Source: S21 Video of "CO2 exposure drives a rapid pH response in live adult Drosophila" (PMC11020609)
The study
The authors image a pH sensor in the ovaries of living, intact adult female flies, through the ventral abdominal cuticle, while giving a pulse of CO2, the usual fly anaesthetic. They compare control flies with flies lacking all six Imaginal disc growth factors (Idgfs, chitinase-like proteins).

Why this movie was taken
It is one of 11 recordings of Idgf-null flies. The fly carries tpHusion, a ubiquitously expressed, membrane-tethered sensor: superecliptic pHluorin (green, brighter at higher pH) fused to FusionRed (magenta, relatively insensitive to pH). The single panel merges both channels. The yellow outline marks the region of main-body follicle cells of a mid-stage egg chamber where each channel was measured. 100% CO2 was turned on at 1 min and off at 2 min. One frame every 15 s for 10 min, clock printed; confocal, 512 x 512 pixels. Scale bar 50 µm.

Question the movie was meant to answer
Does intracellular pH in the follicle cells, judged from green relative to magenta, change over the recording, and if so when and how?

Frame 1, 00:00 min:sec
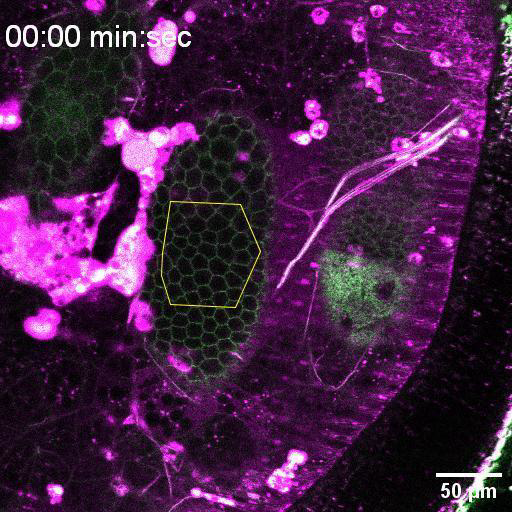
The follicle cells of a mid-stage egg chamber form a closed epithelial sheet around the germline, here seen face-on through the abdominal wall of a living fly. tpHusion outlines their polygonal borders because the sensor is tethered to the plasma membrane, so pHluorin reports pH near the membrane while FusionRed tracks how much sensor is present. Cells normally hold their pH steady by balancing metabolic acid against bicarbonate buffering and membrane transporters such as Na+/H+ exchangers. CO2 tests that balance: it should reach the ovary through tracheae and hemolymph, cross membranes and hydrate, with carbonic anhydrase speeding the release of protons. The pulse asks how far these cells acidify and how they recover without Idgfs, secreted proteins whose link to pH control is uncertain.

The fly is now in air, one minute before CO2. The follicle borders carry clear pHluorin signal that exceeds FusionRed, as expected if the sensor is not strongly quenched by acid, although one frame gives a baseline rather than an absolute pH. The sheet is intact and closely packed. Neighbouring lobed tissue, probably fat body, is dominated by FusionRed-channel signal; differing expression, sensor turnover or autofluorescence could explain this, so it need not be more acidic. The paired bright tubes are probably tracheae.

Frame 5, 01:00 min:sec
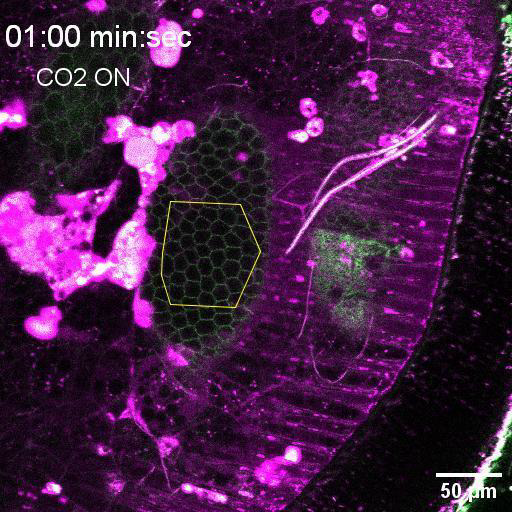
The follicle cells hold near-membrane pH roughly steady through the minute in air. Inside the outline, pHluorin stays close to or slightly above FusionRed along the same polygonal borders, with the balance varying by only a few percent. This fly, which lacks Idgfs, therefore shows no obvious baseline drift, probably because transport and buffering keep pace with metabolic acid. The frame marking CO2 onset lies about 5% below the earlier frames, no more than their own scatter, so acidification has not clearly begun here.

The abdomen does move. After a small transient shift at 00:30, a larger displacement appears between 00:45 and 01:00: the body-wall edge moves inward by nearly 10 µm, the probable tracheae shift and more of the striated layer, possibly body-wall muscle, comes into view. Muscle contraction, an early reaction to the gas or the push of its flow could each explain this. The neighbouring egg chamber and the patch beside the body wall also lose pHluorin, but this tissue has moved relative to the focal plane or lies under the newly visible striated layer, so the loss alone is not evidence of acidification.

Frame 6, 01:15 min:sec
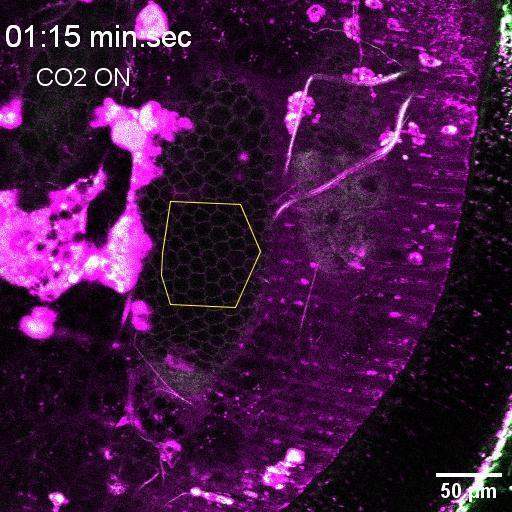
The follicle cells acidify within 15 s of CO2 being switched on. Their borders lose about half of their pHluorin signal while FusionRed falls by only about a tenth, so the balance drops to a little over half its baseline value and FusionRed now exceeds pHluorin. The same polygons remain sharp and in place, so loss of focus or sensor is unlikely to explain the change in balance. CO2 probably arrives through the tracheae, crosses membranes and hydrates, releasing protons faster than buffering and acid-extruding transporters can remove them; carbonic anhydrase would help explain the speed.

The effect is not confined to the outlined cells: pHluorin also falls relative to FusionRed across the rest of this follicle sheet, in the neighbouring egg chamber and in the patch beside the body wall, although that patch has moved by tens of micrometres. This suggests a tissue-wide acid load. Idgfs are therefore not required for rapid acidification, but its size needs comparison with controls.

Tracheae and probable fat body shift markedly, consistent with continuing abdominal movement, while the follicle sheet stays intact.

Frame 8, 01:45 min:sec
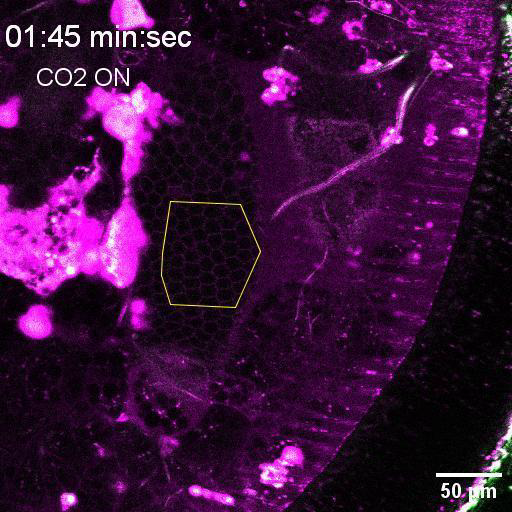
The follicle cells acidify further while CO2 is still flowing, but the visible fall is almost over by 01:45. Inside the outline, the balance of pHluorin to FusionRed drops from a little over half of baseline to about 35% at 01:30, then only to about 32% at 01:45, leaving faint, FusionRed-dominated borders. Most of the measurable acidification therefore takes 30 s. Dissolved CO2 probably approaches a steady level, with buffering and acid export slowing the last part. Superecliptic pHluorin is also dim and insensitive at low pH, so a continuing fall could be partly hidden. The rest of the sheet and the patches at its lower end and beside the body wall shift the same way, supporting a tissue-wide load without Idgfs. No recovery is visible.

The abdomen moves again, mostly between 01:30 and 01:45: probable tracheae leave the focal plane and the probable fat body changes outline. Changing muscle tone under anaesthesia could explain this. A focal shift may add to the dimming of the follicle borders, but would not readily reverse their channel balance, and FusionRed there falls by less than a tenth. The polygonal sheet remains continuous.

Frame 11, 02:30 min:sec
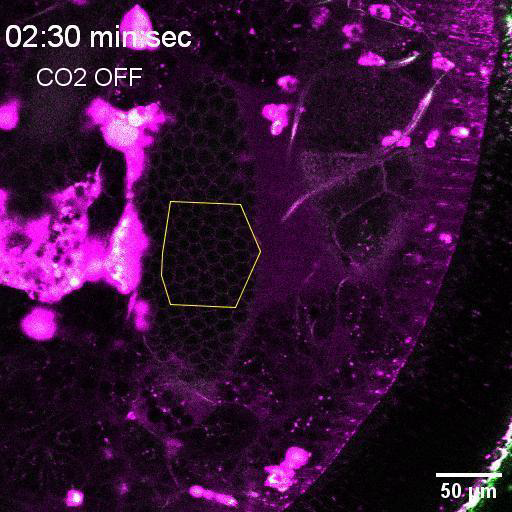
The follicle cells stop acidifying and begin to recover within about 15 to 30 s of CO2 being switched off. Their balance of pHluorin to FusionRed stays at about a third of baseline at 02:00, rises slightly at 02:15 and reaches nearly half by 02:30. The borders are still faint and FusionRed-dominated, so pH remains well below baseline. The same turn appears through the rest of the sheet and in the tissue beside the body wall, so the acid load is easing beyond the outlined cells.

As air replaces CO2, the gas probably diffuses back out, pulling bicarbonate and protons together into CO2 and water. Acid-extruding transporters may contribute, but this movie cannot separate the two. The sensor's low sensitivity in acid may make the first part of recovery look slower than it is. The start of recovery does not require Idgfs.

The abdomen keeps shifting: the probable fat body changes outline, and large polygonal compartments with granular interiors, probably nurse cells, appear in the tissue beside the body wall. Their membranes are also FusionRed-dominated. Focus could alter border brightness, but would not readily explain the returning channel balance.

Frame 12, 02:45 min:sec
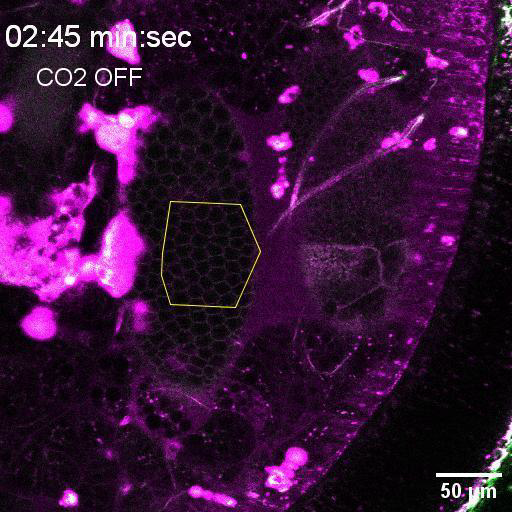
The follicle cells keep recovering 45 s after CO2 stopped, without a pause. Their balance of pHluorin to FusionRed rises from just under half of baseline at 02:30 to about 55% at 02:45, as large a step as the one before. The rest of the sheet rises by a similar amount, which one local focal change would not readily produce. FusionRed still exceeds pHluorin, so the cells remain more acidic than before the pulse. Continued CO2 washout, with acid extrusion possibly helping, would explain a steady climb.

The clearer movement is mechanical. The compartmented tissue beside the body wall slides about 70 µm toward the lower end of the follicle sheet as a unit, and the probable tracheae come into view as a longer, forked pair. The outlined chamber shifts only slightly, so this is not simple whole-sample drift. Ovarian sheath or abdominal muscle contracting as anaesthesia wears off is a plausible cause. The coherent movement fits a neighbouring egg chamber with nurse cells, without proving it.

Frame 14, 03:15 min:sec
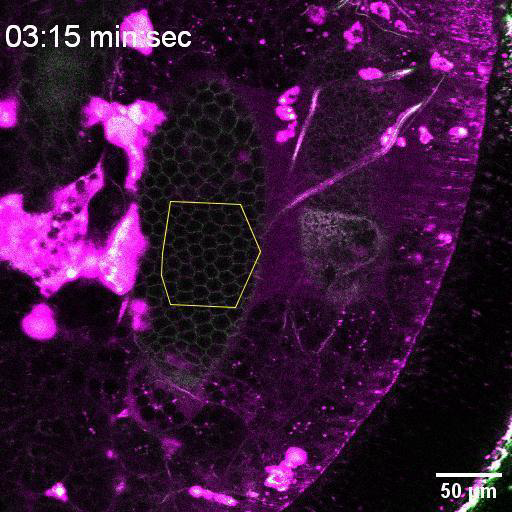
The follicle cells recover fastest in this interval. Their balance of pHluorin to FusionRed climbs from about 55% of baseline at 02:45 to about two-thirds at 03:00 and just over 80% at 03:15, the largest single step of the recovery. By then the two signals are nearly balanced along the borders, inside the outline and across the sheet, though pHluorin is still weaker than before the pulse. The egg chamber on the far side of the probable fat body regains only a trace of pHluorin. Recovery is therefore strong without Idgfs. Residual CO2 washing out probably still consumes protons, with acid-extruding transporters perhaps adding to it; the sensor also responds more steeply as pH leaves its dim range, which may exaggerate the acceleration. A better focal plane could sharpen the borders, but would not readily shift the channel balance.

The abdomen moves again: the compartmented tissue slides back by nearly 30 µm, under half of its earlier travel, and the probable fat body and follicle sheet shift toward the body wall. This back-and-forth suggests muscle contraction and relaxation rather than steady drift. That tissue is also recovering but remains FusionRed-dominated.

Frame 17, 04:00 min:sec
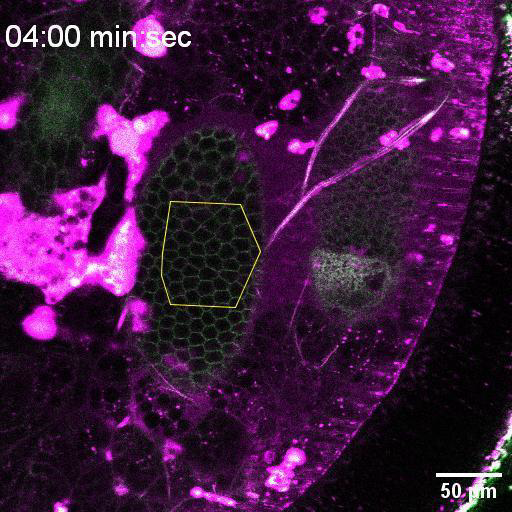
The follicle cells bring pH close to its starting level two minutes after CO2 stopped. Inside the outline, the balance of pHluorin to FusionRed rises at every sample, from about 80% of baseline at 03:15 to 90% at 03:30 and roughly baseline by 04:00, each step smaller than the last. The chamber beyond the probable fat body brightens in pHluorin too, and the tissue beside the body wall moves from FusionRed dominance to balance, so recovery is tissue-wide without Idgfs. CO2 washout probably contributes less as dissolved gas falls, leaving acid extrusion a possible larger share; in isolated follicles, blocking Na+/H+ exchange and amiloride-sensitive Na+ channels, or V-ATPases, acidifies follicle cells (PMC6588877). The sensor is uncalibrated here, so this is recovery of signal rather than of a known pH.

The upper end of the visible sheet retreats by roughly 35 µm while its lower end barely moves, so the chamber has probably tilted or slid through the focal plane rather than shortened. The tissue beside the body wall slides downward again, consistent with recurring muscle activity. A fine cellular mesh now shows above it, suggesting follicle epithelium beside the probable nurse cells of the same chamber.

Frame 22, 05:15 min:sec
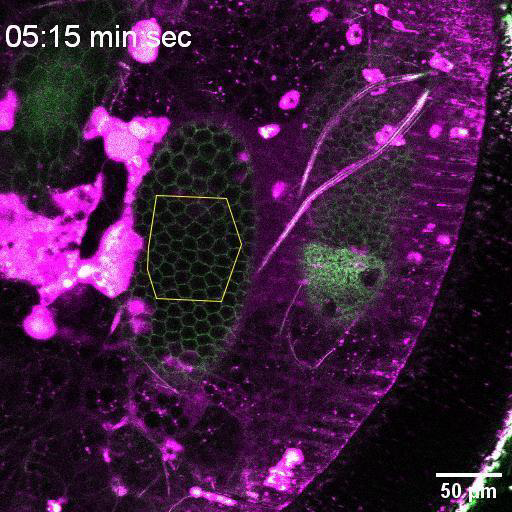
The follicle cells have essentially finished recovering. Their balance of pHluorin to FusionRed rises only slightly between 04:00 and 05:15, from about baseline to several percent above it, small enough for focus or tilt to explain. This slowing fits most of the CO2 having washed out, with acid extrusion left to correct a shrinking deficit; the small excess does not establish an overshoot.

The tissue beside the body wall is still changing. Its densely membraned patch climbs steadily from balance to the clear pHluorin dominance it had before CO2, reaching that level about 75 s after the outlined cells reached theirs. The chamber beyond the probable fat body also gains pHluorin. The patch may clear its acid later than the outlined cells, or have less FusionRed-channel tissue over it now. The fine mesh above it is also clearer, strengthening the case for a small-celled follicle epithelium.

Movement continues, but is gentler: the outlined chamber shifts by roughly 10 µm and the probable tracheae bend, consistent with mild continuing muscle activity. The sheet stays intact.

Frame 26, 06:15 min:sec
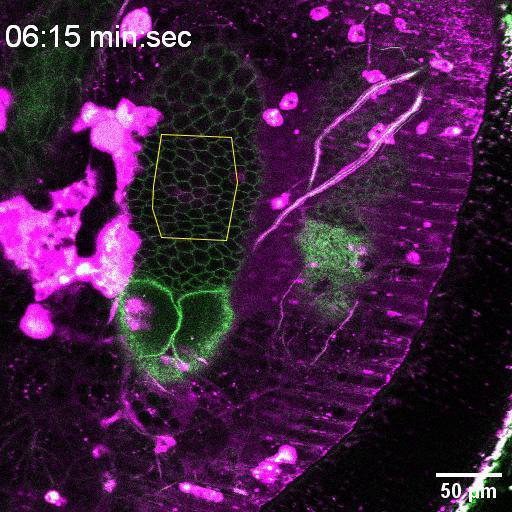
The follicle cells hold their recovered pH: inside the outline pHluorin stays at or just above FusionRed, with no clear further rise four minutes after CO2 stopped. A few central borders look closer to balance at 06:00 and 06:15, when the outline lies over a different part of the field. FusionRed rises there without any loss of pHluorin, so overlying FusionRed-channel tissue explains it better than acidification.

The main event is mechanical. The chamber's upper end advances stepwise by nearly 60 µm while its lower end stays almost fixed, so the chamber is probably rolling or tilting, perhaps pulled by ovarian sheath or abdominal muscle. A bright patch enters the plane at 06:00, and by 06:15 it becomes large cells with strongly pHluorin-dominated membranes, almost certainly nurse cells under thin stretched follicle cells. This would make the lower end anterior. Their brightness reflects newly exposed germline, not alkalinization. Shortened follicle outlines nearby could be compression, tilt or movement during the scan.

The neighbouring chamber's patch and fine mesh could likewise be nurse-cell and follicle regions of one chamber.

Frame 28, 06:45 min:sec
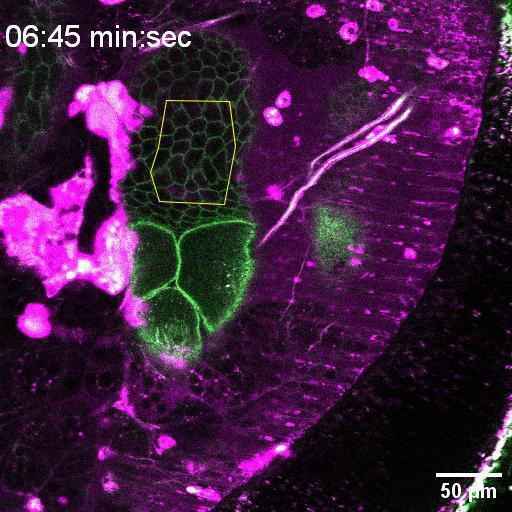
The follicle cells keep their recovered pH: pHluorin still modestly exceeds FusionRed along their borders, with no consistent change. The larger, more irregular outlines at 06:45, 15 s after they looked small and regular, are too sudden for growth. A different depth in the epithelium, tissue strain or movement during the scan is more likely.

Muscle probably drives the rest. By 06:30 the chamber has slid away from its nurse-cell end, carrying the nurse-cell boundary roughly 45 µm, while the body-wall edge stays nearly still. That favours ovarian sheath contraction over whole-abdomen movement. By 06:45 the lower body wall has moved inward by tens of micrometres, more striated layer is exposed, and the neighbouring chamber's patch shrinks and dims as it leaves focus, so body-wall muscle probably contracts too.

Three large cells now meet along strong, pHluorin-rich membranes, supporting their identity as nurse cells. Two germline membranes pressed together could partly explain the brightness; without earlier views, their pH response cannot be judged.

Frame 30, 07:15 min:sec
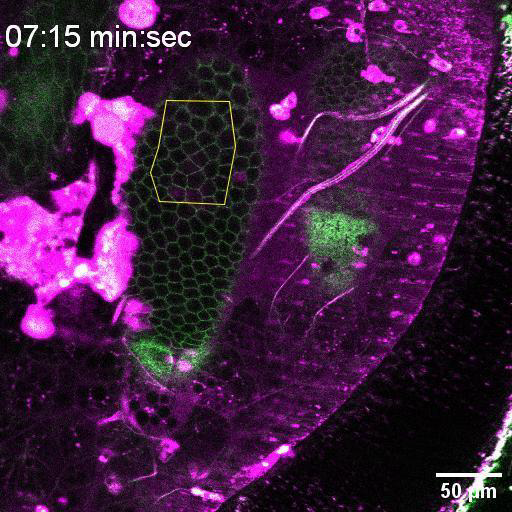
Ovarian muscle probably relaxes or pulls the other way, reversing the chamber's earlier travel. The boundary between follicle sheet and nurse cells moves roughly 50 µm toward the anterior end by 07:00 and nearly as far again by 07:15, leaving only a grazing glimpse of nurse-cell membrane. Body wall and fat body barely shift, and the chamber's anterior tip stays nearly fixed, so the chamber probably slides and rolls, bringing its main-body epithelium back into the plane.

The follicle cells regain regular, near-hexagonal outlines within 15 to 30 s, which supports strain, depth or scan-time movement for the irregular shapes at 06:45. The neighbouring chamber's patch and mesh also return without a matching body-wall retreat, so body-wall contraction alone does not explain their loss.

pHluorin still modestly exceeds FusionRed across the sheet. Some outlined borders look dimmer and closer to balance at 07:15, but different cells or overlying FusionRed-channel tissue could explain this local difference; renewed acidification is not established.

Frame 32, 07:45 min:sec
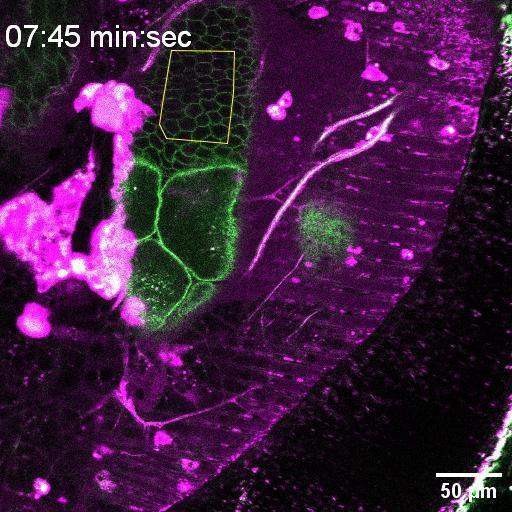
The ovary probably contracts again, repeating the movement seen from 06:00 to 06:45. The boundary between follicle sheet and nurse cells moves nearly 70 µm away from the anterior end by 07:30 and about 70 µm more by 07:45. At first the anterior tip and body wall barely move while the neighbouring chamber's patch already shrinks. By 07:45 the tip retreats by about 30 µm and the lower body wall moves inward by about 20 µm, exposing more striated layer. Large organ movement with a nearly still wall points to ovarian muscle. In isolated ovaries the peritoneal sheath contracts about six times a minute and ovarioles about twelve times (PMC1526757), so several contractions could fall between samples and neither their rhythm nor which muscle acted first is resolved.

At 07:30 the follicle cells nearest the nurse cells become wide and short along the chamber's long axis, and some higher cells look flattened at 07:45. Brief compression fits, but tilt or movement during the scan could contribute.

The follicle cells keep their recovered pH. Within the redrawn outline at 07:45, the cells nearer the nurse cells show a clear pHluorin excess while those farther away are closer to balance, but pHluorin has not fallen overall, so renewed acidification is not established. The nurse-cell membranes remain strongly pHluorin-dominated.

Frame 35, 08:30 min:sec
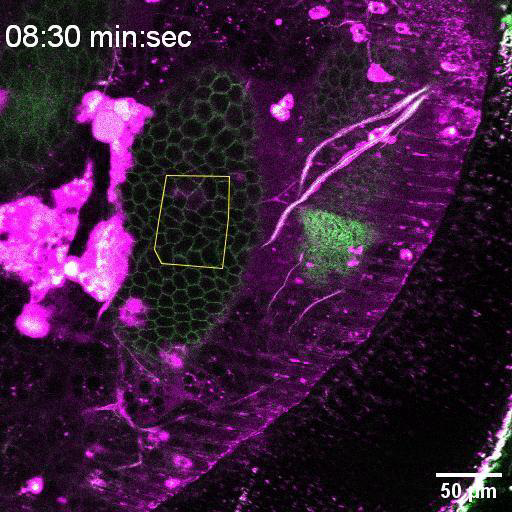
The ovary relaxes or is pulled back again, completing another cycle of the back-and-forth first seen at 06:00. The boundary between follicle sheet and nurse cells moves about 100 µm toward the anterior end by 08:00, and by 08:15 the nurse cells have left the plane; the chamber then nearly rests. The body wall does not retreat to match, so ovarian sheath muscle remains the likelier driver. The follicle cells lose their flattened look by 08:00, supporting brief strain or tilt rather than lasting change. The neighbouring chamber's mesh and patch also return, the patch unevenly.

The follicle cells keep a modest pHluorin excess along their borders, so recovered pH is holding more than six minutes after CO2 stopped, still without Idgfs. A faint FusionRed-channel haze inside the outline stays put while the epithelium slides beneath it, and it already lay over a nurse cell at 07:45. It is therefore probably overlying tissue, which supports the earlier suspicion that local shifts toward balance need not be acidification.

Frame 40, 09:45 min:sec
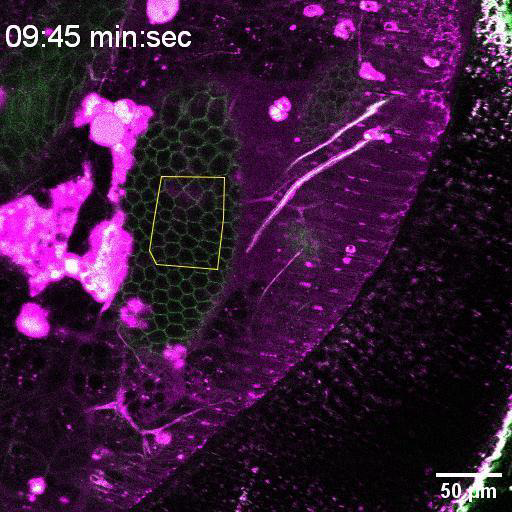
The follicle cells hold their recovered pH to the end of this interval, nearly eight minutes after CO2 stopped. Where the outline is clear of overlying tint, pHluorin exceeds FusionRed by about as much as before the pulse, with no new trend. These main-body cells therefore show a rapid, reversible acidification, then a plateau near the starting level, without Idgfs. The FusionRed tint stays in the upper outline as cells slide, so overlying tissue still explains it better than local acid.

Muscle activity continues. The chamber's upper end retreats about 35 µm by 09:00, then comes partly back, while its lower end barely moves and no nurse cells appear. The probable tracheae bend sharply at 09:00, then straighten, as flexible tubes pulled by shifting organs would. Most of the body wall moves inward by roughly 20 µm, nearly all of it by 09:00, probably through body-wall contraction. The neighbouring chamber's patch survives that shift and nearly vanishes beneath the striated layer only at 09:45, when the wall moves little more, mainly at its upper part. A separate movement of that chamber out of the focal plane therefore fits better. Its abrupt loss, without dimming of the outlined sheet, does not indicate acidification.

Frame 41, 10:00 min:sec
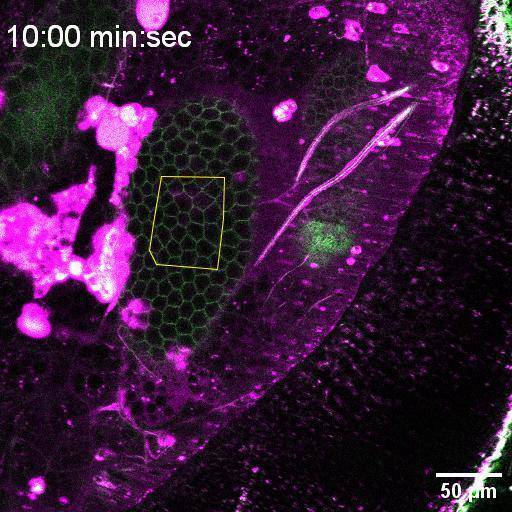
The follicle cells end the recording at their recovered pH, eight minutes after CO2 stopped. Away from the overlying tint, pHluorin exceeds FusionRed about as much as at the start, with no new trend. Without Idgfs, these cells therefore acidify within 15 s of CO2, begin to rebound within 15 to 30 s after it stops, return close to their starting balance in about two minutes and then hold steady. CO2 entry and washout probably drive much of this. The signal is back near baseline to within about a tenth, but tissue shifts and the uncalibrated sensor leave a small lasting difference in pH undecided.

Muscle is still moving the ovary. The chamber's side facing the body wall extends by roughly 15 µm and its upper cells look more regular, fitting a roll that brings more epithelium into the plane. The neighbouring chamber's pHluorin-rich patch and mesh return while the body wall shows only small, uneven shifts, so that chamber can probably move in and out of the plane on its own. One bent tube now shows parallel walls around a narrow lumen, strengthening its identification as a trachea.

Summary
Follicle cells hold their pH by balancing metabolic acid against buffering and acid export, and CO2 overwhelms that balance by dissolving, crossing membranes and hydrating to release protons. From 00:00 to 01:00, in air, pHluorin held steady at or slightly above FusionRed. By 01:15, within 15 s of CO2, their ratio had fallen to about half of baseline; it reached about a third by 01:30 and levelled there until 02:00. Neighbouring ovarian tissue shifted too, so the acid load was not local. The ratio turned upward at 02:15 and climbed without a pause: nearly half of baseline at 02:30, about 80% at 03:15, 90% at 03:30 and roughly baseline by 04:00. It then held within about a tenth of baseline to 10:00, apart from local tint. CO2 washout probably drove much of the rebound, with acid exporters perhaps contributing more later. The epithelium stayed continuous. Meanwhile muscle probably moved the organs: the chamber slid back and forth between about 06:00 and 08:15, briefly exposing nurse cells, and the body wall ended tens of micrometres further inward.

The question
Yes: the ratio of pHluorin to FusionRed, and so near-membrane pH in the follicle cells, falls during CO2 and recovers afterwards. The movie answers direction and timing clearly, and the size of the signal change well: a drop of about two-thirds, then return to about the starting ratio two minutes after CO2 stopped. Sharp polygons at 01:15 argue against focal loss, and pHluorin falls about threefold or more while FusionRed falls by less than a fifth. The ratio is uncalibrated and the sensor is insensitive in acid, so pH units, a small overshoot near 05:45 (about 10%) and late drift remain undecided; later dips come with overlying FusionRed-channel tissue. Three control recordings fall to a similar depth, about a fifth to a third of baseline. One Idgf-null fly cannot show what Idgfs contribute.

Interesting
1. The chamber slides repeatedly by 50 to 100 µm while body wall and fat body often barely move. Movement is certain; ovarian muscle as its source is moderately likely. In isolated ovaries the peritoneal sheath contracts about six times a minute and ovarioles about twelve (PMC1526757), so 15 s sampling cannot show the true rhythm. Ovariole fibres are circular and sheath fibres form a mesh, so a lengthwise slide may be a squeeze transmitted through the ovary. Label muscle calcium, image faster and include air-only flies.

2. The germline probably acidifies with its epithelium. The probable nurse-cell membranes beside the body wall are FusionRed-dominated at 02:30, and nurse cells in two control recordings, followed through the pulse, fall to about a fifth to a third of baseline and recover. The strongly pHluorin-dominated nurse cells at 06:15 to 07:45 are therefore probably recovered ones. Confidence is moderate, because the nurse cells seen in this movie belong to different chambers and planes. Follow one chamber's nurse cells in calibrated z-stacks.

3. Recovery here looks fast. The displayed ratio regains 90% of baseline by 03:30, as in another Idgf-null recording, and by about 04:45 in a third; three control recordings need until about 05:45 to 07:15. Faster CO2 washout, stronger acid export or different starting pH could each explain this. Confidence is low: three flies per genotype, uncalibrated display values and unequal depth. Compare all recordings from raw ratios, then test Na+/H+ exchanger and carbonic anhydrase knockdown in follicle cells.

